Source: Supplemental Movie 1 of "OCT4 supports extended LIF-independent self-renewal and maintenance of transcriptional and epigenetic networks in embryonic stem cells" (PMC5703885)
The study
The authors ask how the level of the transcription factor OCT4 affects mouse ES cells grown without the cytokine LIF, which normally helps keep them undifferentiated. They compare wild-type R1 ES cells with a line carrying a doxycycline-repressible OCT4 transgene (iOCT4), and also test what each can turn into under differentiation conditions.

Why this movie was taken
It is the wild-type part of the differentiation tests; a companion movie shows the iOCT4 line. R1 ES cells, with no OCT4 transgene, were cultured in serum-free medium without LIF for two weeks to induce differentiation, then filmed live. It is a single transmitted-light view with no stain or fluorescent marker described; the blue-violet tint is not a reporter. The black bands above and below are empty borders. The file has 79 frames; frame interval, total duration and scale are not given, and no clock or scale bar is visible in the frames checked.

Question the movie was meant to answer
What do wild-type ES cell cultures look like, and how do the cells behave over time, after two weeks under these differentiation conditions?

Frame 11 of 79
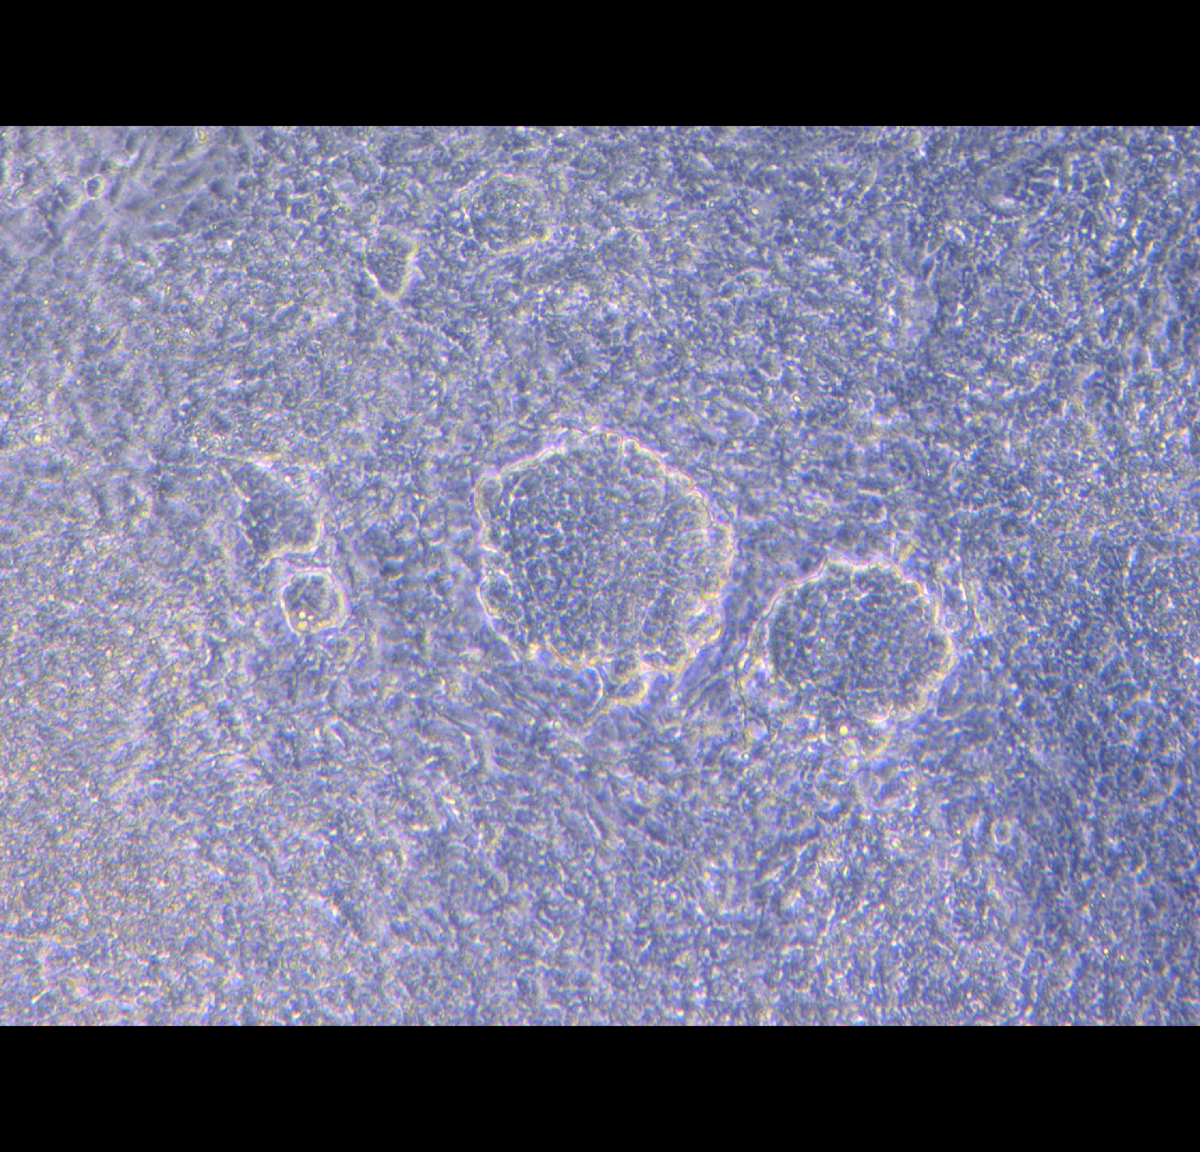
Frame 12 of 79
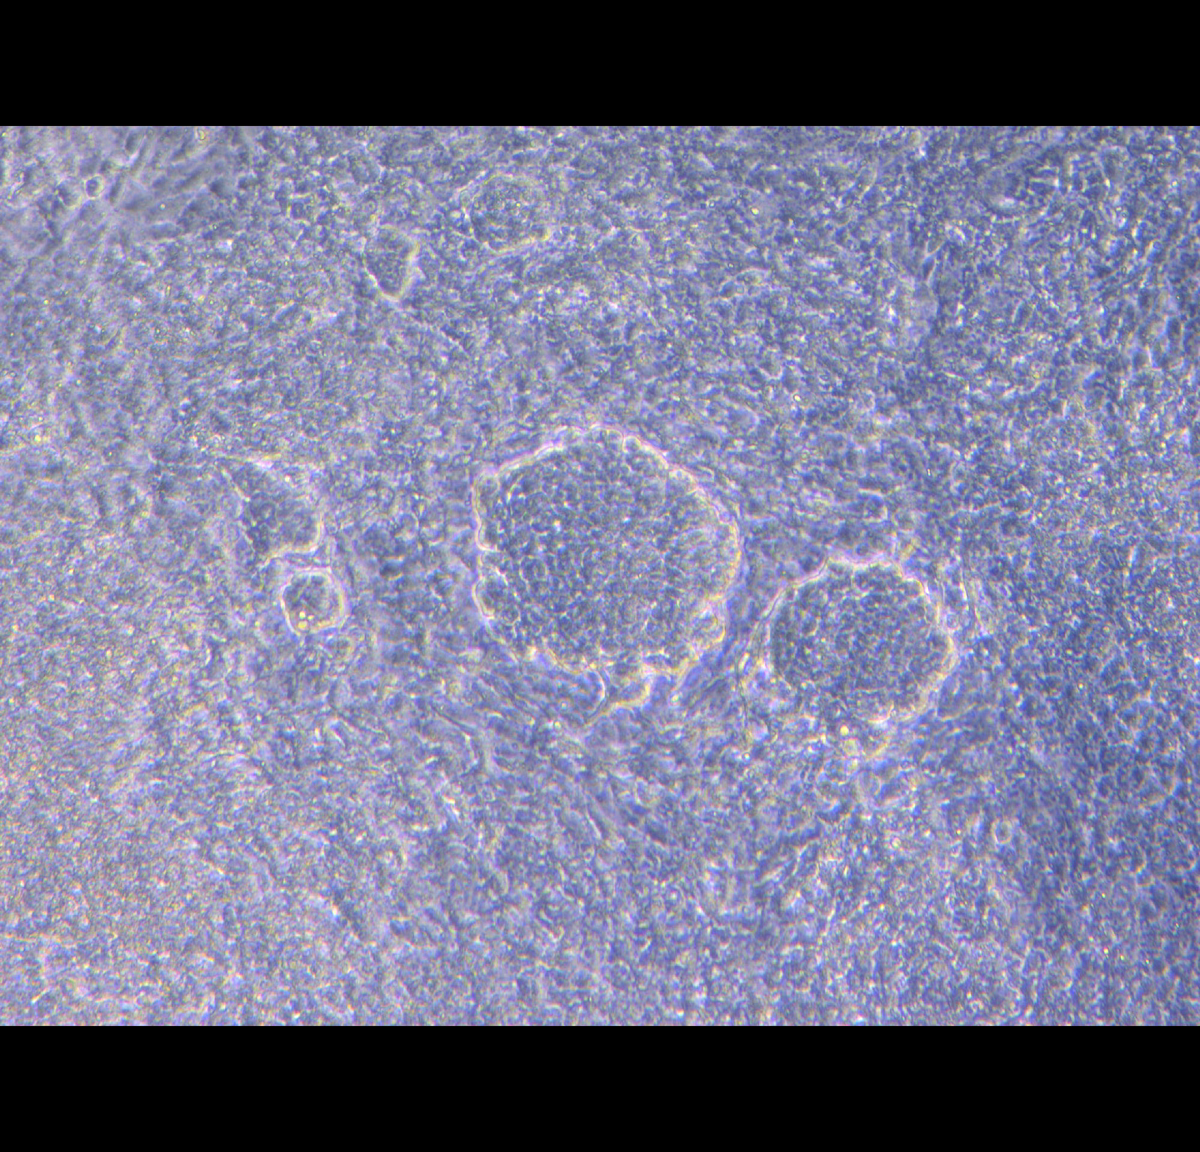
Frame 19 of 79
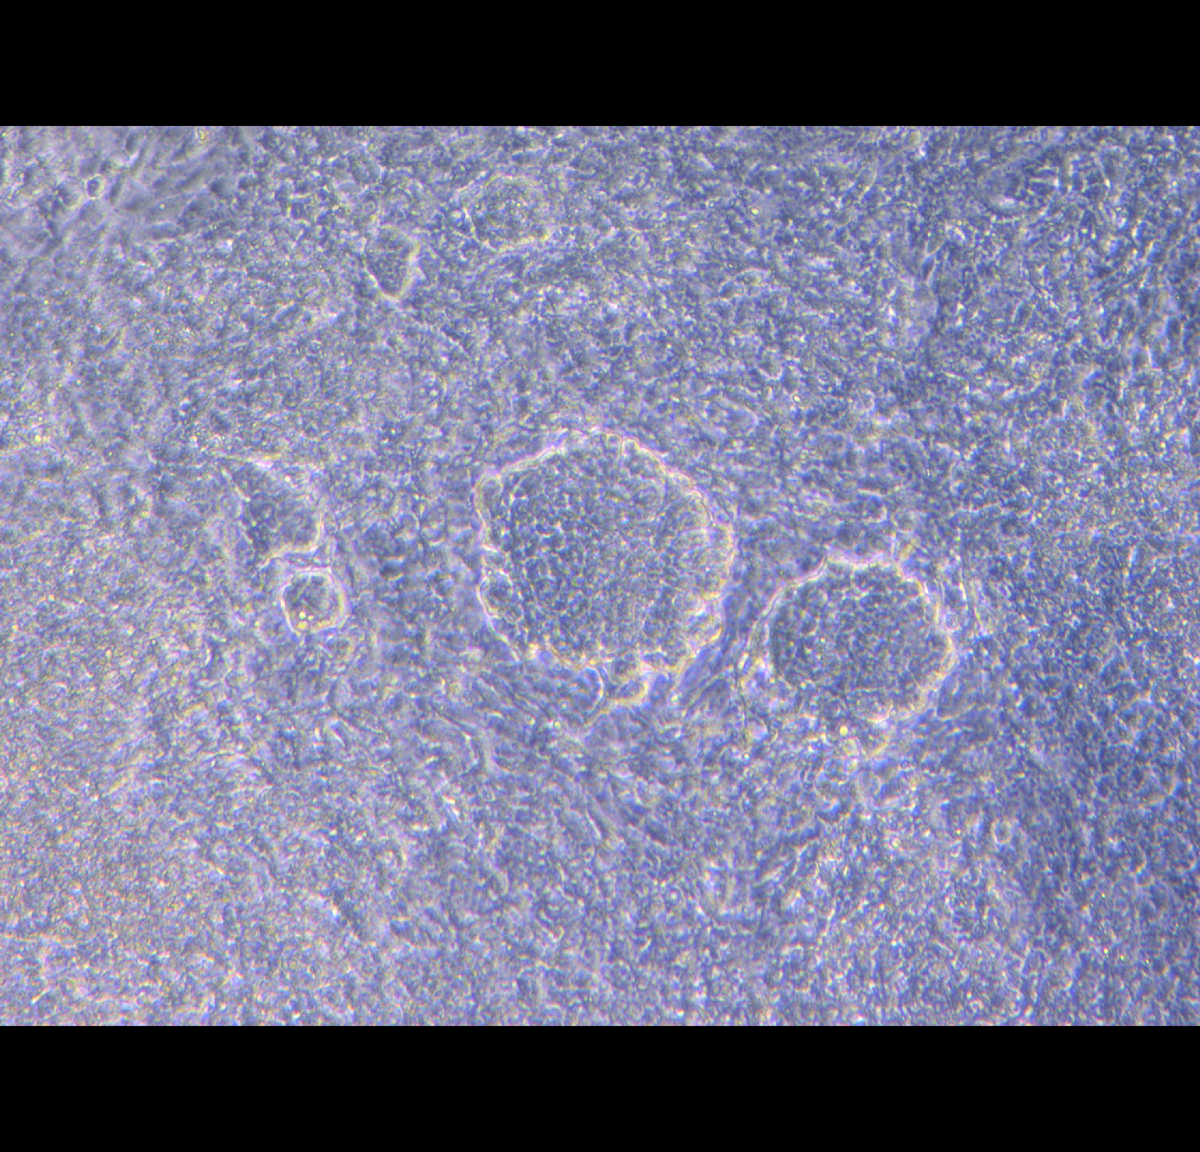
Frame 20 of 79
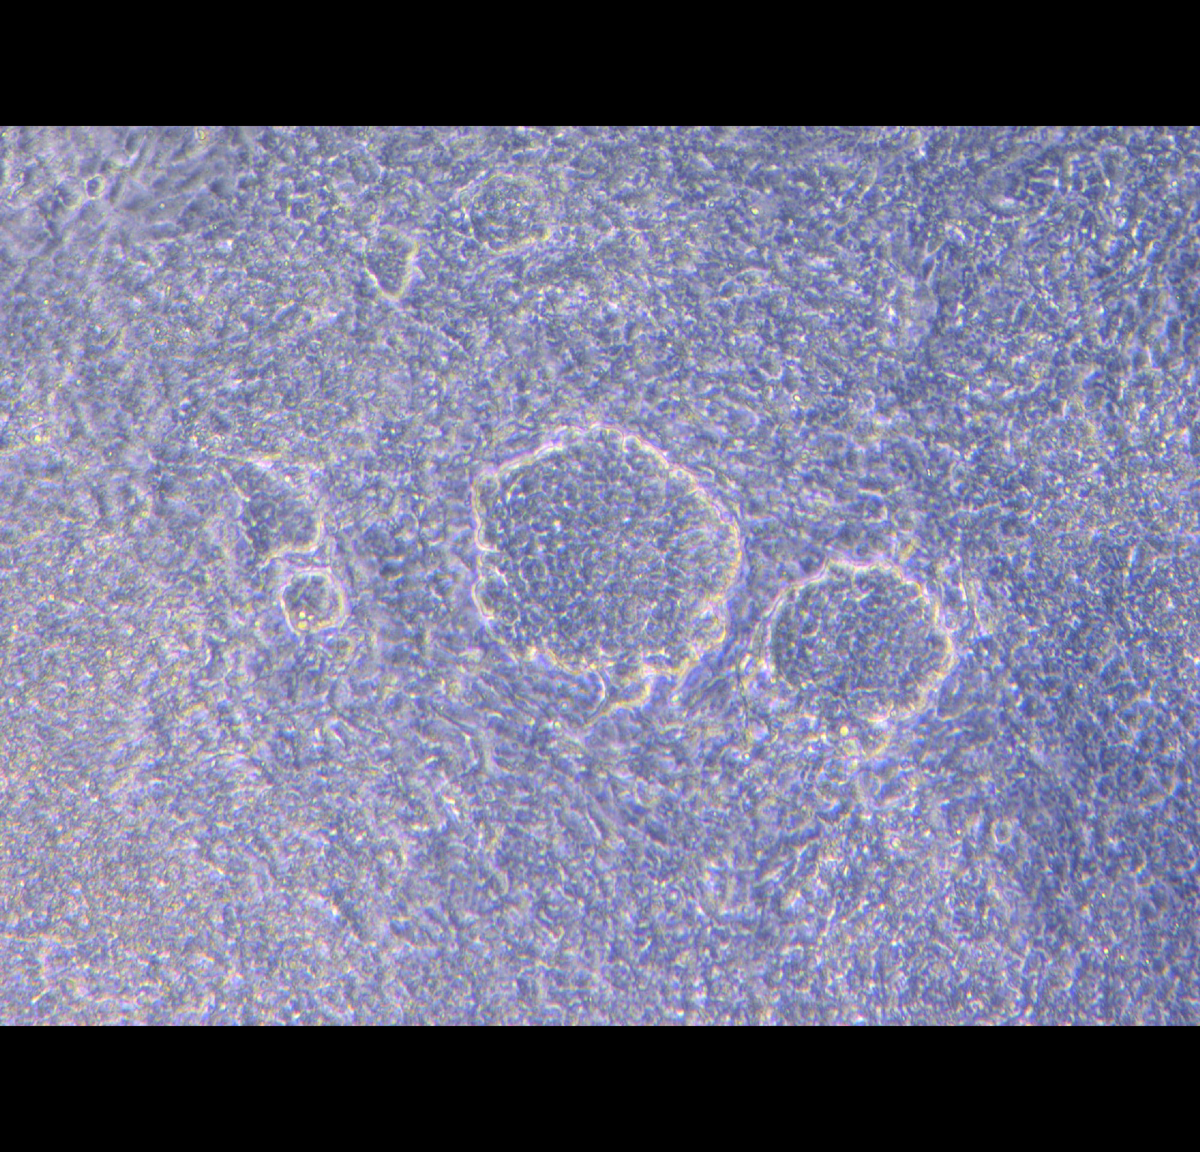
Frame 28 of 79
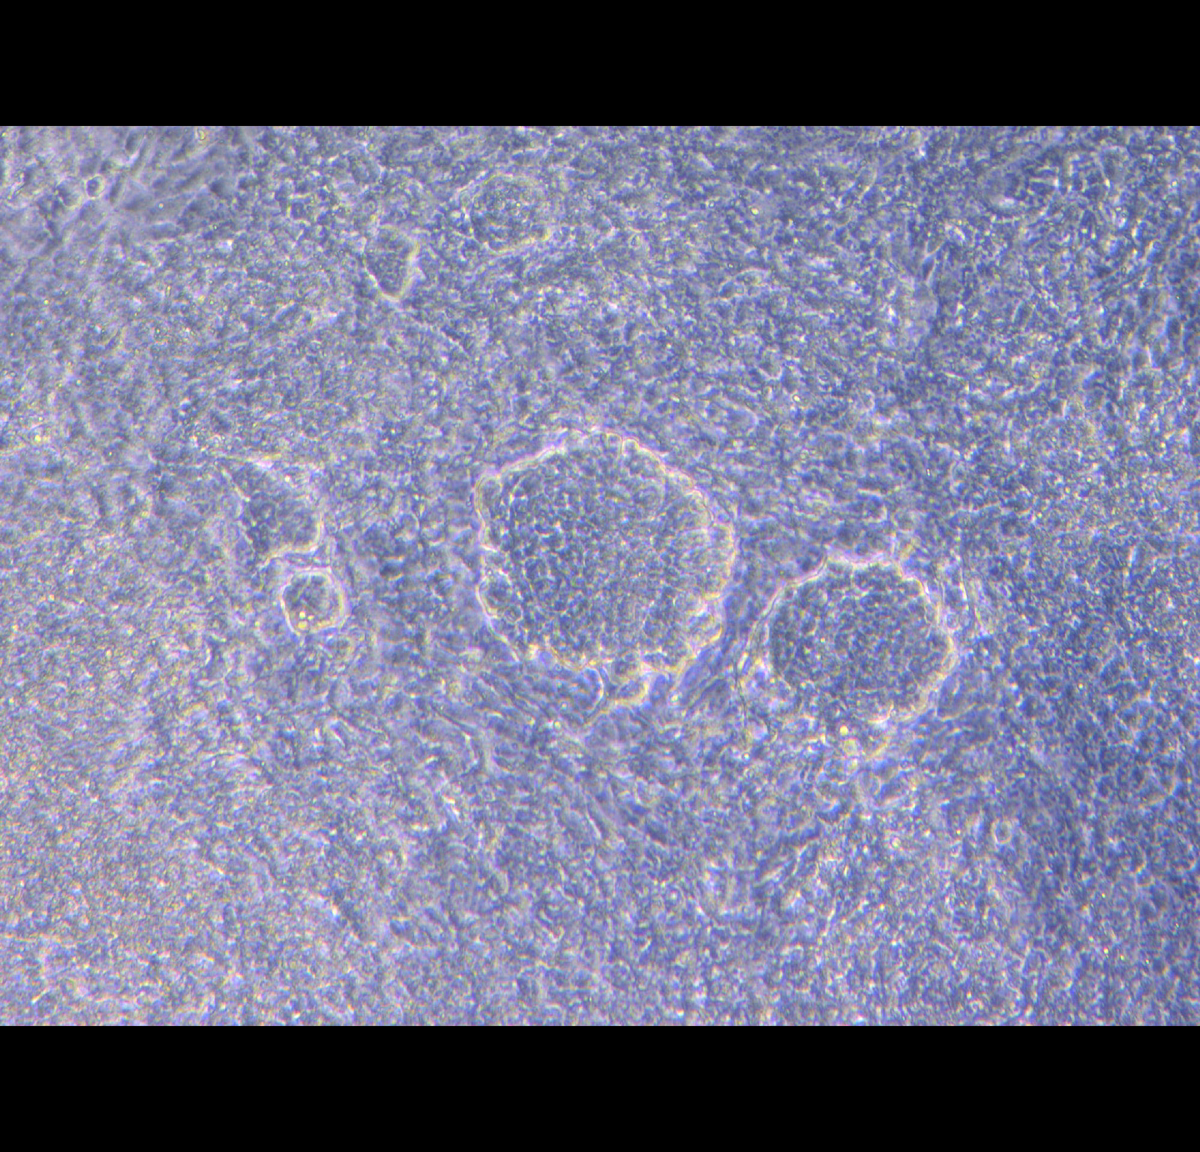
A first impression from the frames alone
The two islands keep close to a 4:3 beat ratio while both speed up. Seen: the islands beat nearly together at about frame 11 and again at about frame 43. Between those points the central island completes four cycles (11, 19, 28, 34, 43) and the neighbour three (10-11, 19-20, 31, 42-43). From there to frames 70-71 the central island again completes four (43, 50, 56, 63, 70) and the neighbour three (42-43, 52, 62, 71). The mean central pause falls from about 8.0 to 6.8 frames and the neighbour's from about 10.7 to 9.5, so the ratio is roughly kept while both rates change. Established: weakly coupled oscillators can lock at ratios other than 1:1, and warming speeds most cardiac pacemakers together. Inference: the islands may not be fully independent. Weak stretch or electrical coupling could hold a loose 4:3 pattern, or a shared factor such as temperature or pH could change both rates without coupling. Two repeats, with timing good to about half a frame, could be chance.

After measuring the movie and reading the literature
Two beating islands fall 4:3 by chance
Two neighbouring patches of beating heart-like cells do beat four times to three over two stretches of this short movie, but their beats slide past each other instead of repeating in step, so the ratio is best explained as chance between separate, slightly irregular pacemakers.

Cultures of differentiating ES cells often contain several patches of heart-like cells, each with its own pacemaker (established knowledge). Here two islands sit side by side. The first reader saw the larger beat four times while the smaller beat three, twice in a row and faster the second time, and asked whether they are coupled.

The tests that would settle coupling, hundreds of beats and cutting the bridge, cannot be run: there are 11 and 9 beats from one pair in one movie.

The counts are right in 2 of 2 windows, and the file-wide ratio of mean intervals is 1.33. The pattern behind the counts does not repeat. Locked islands would place the neighbour's beats at the same points of the central cycle in each round. The middle beats land at 0.09 and 0.49 in the first round and 0.31 and 0.85 in the second, beyond timing error. At the three near-coincidences the neighbour leads, nearly ties, then lags. The ratio in moving windows ranges from 1.24 to 1.48. Unlocked trains with the same intervals make the noticed pattern in 5-8% of runs. Simulated locking with 0.6 frame of jitter or less rarely looks this disordered (2.5% or less); with one frame it does in 6.4%, so loose locking is not excluded.

The speed-up is less clear-cut. The neighbour's intervals lengthen from 8.2 to 11.8 frames and then shorten; neither island has a significant trend. Against my reading, the two islands' smoothed intervals correlate at 0.56 (p=0.083), and five of five foci lean towards shorter intervals, though pooled p is 0.26. Over the reader's own windows, none of the three other foci shares the rise. A mild shared drift remains possible.

A mechanical link is seen: each island tugs the other by less than a pixel. None of five central tugs comes with a neighbour beat. The two central intervals with a mid-cycle neighbour beat are the two shortest of ten (unadjusted p=0.0008), but this falls to p=0.165 after correction, and Movie 2 does not show it. Movie 2's two regions have a ratio near 2:1.

The paper reports only that the cells beat; Figures 2, 7, 8 and Supplemental Figures 1-2 plot no beating. Independent cardiac spheroids overtaking each other are already described (PMC8313529). Conclusion: correct counting, most likely a chance ratio, no evidence of locking, mechanism untested.

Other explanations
1. Shared drift such as temperature or pH speeding all foci (about 10%, explains the speed-up only). For: both islands sped up by similar factors between windows (1.18, 1.15), correlation 0.56; fitted interval trend is downward in 5 of 5 foci, and all 5 have a shorter mean in the last third than the first. Against: pooled trend over 5 foci p=0.26, two islands p=0.18; over the reader's own windows the other three foci change by 1.04, 0.99 and 0.81, so 0 of 3 share the rise. Not excluded.
2. Weak phase resetting without locking (about 7%). For: the 2 of 10 central intervals with a mid-cycle neighbour beat are the two shortest (6.06, 6.09). Against: p=0.165 after correcting for phase window; a neighbour/top-left control pair scores p=0.146 in the opposite direction; Movie 2 p=0.65.
3. Stretch or electrical coupling holding 4:3 (about 4%). For: a passive pull is seen, 0.6-0.9 px on the neighbour at central beats 28, 34, 50, 56, 77, and 0.5-0.6 px on the central edge at neighbour beats 2, 31, 62. Against: 0 of those 5 central pulls comes with a neighbour beat; phases do not repeat.
4. Dropped frames or irregular capture (about 3%). Would speed all foci together; 0 of 3 other foci follow. Frame interval unknown.
5. One island's beats counted twice by passive motion: rejected; each contracts inward at its own times.

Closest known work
Nearest: PMC8313529 (opened). A pair of human cardiac spheroids beat independently at 0.86 and 1.54 Hz, one repeatedly overtaking the other, until compression synchronised them. Same: unequal pacemakers slipping past each other. Differs: human spheroids under controlled mechanics; here, unsorted mouse ES culture with a tissue bridge.
PMC3123623 (opened): unlinked cardiomyocytes beat independently and uncorrelated; fibroblast links give synchrony that is sometimes lost. Differs: single cells on a chip, no 4:3.
PMC12900431 (opened): phase resetting and N:M locking of optically paced human cardiac spheroids. Differs: imposed pacing.
PMC6773847 (opened; only a methods passage returned): measures beat-interval variability in human stem-cell cardiomyocytes.
PMC8178324, PMC8078107 (openings only): synchrony in clusters; beating foci in mouse ES cultures.
What is left as new: nothing supported; only the particular near-4:3 count in this movie.

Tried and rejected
Locking at 1:1, 5:4, 3:2, 7:5, 9:7 and 6:5: best single p=0.022-0.045 (6:5), p=0.46-0.50 for the largest over the ratios other than 1:1. Phase-response tests in seven directed pairs: none below 0.14 after window correction. Shared drift over five foci: downward in all five but pooled p=0.26. My first draft said other foci do not change with the islands; that holds for the reader's windows (0 of 3) but not for first versus last third, and is corrected here. Duplicate frames and drift: none. The edge script failed in a check and was redone in a check.

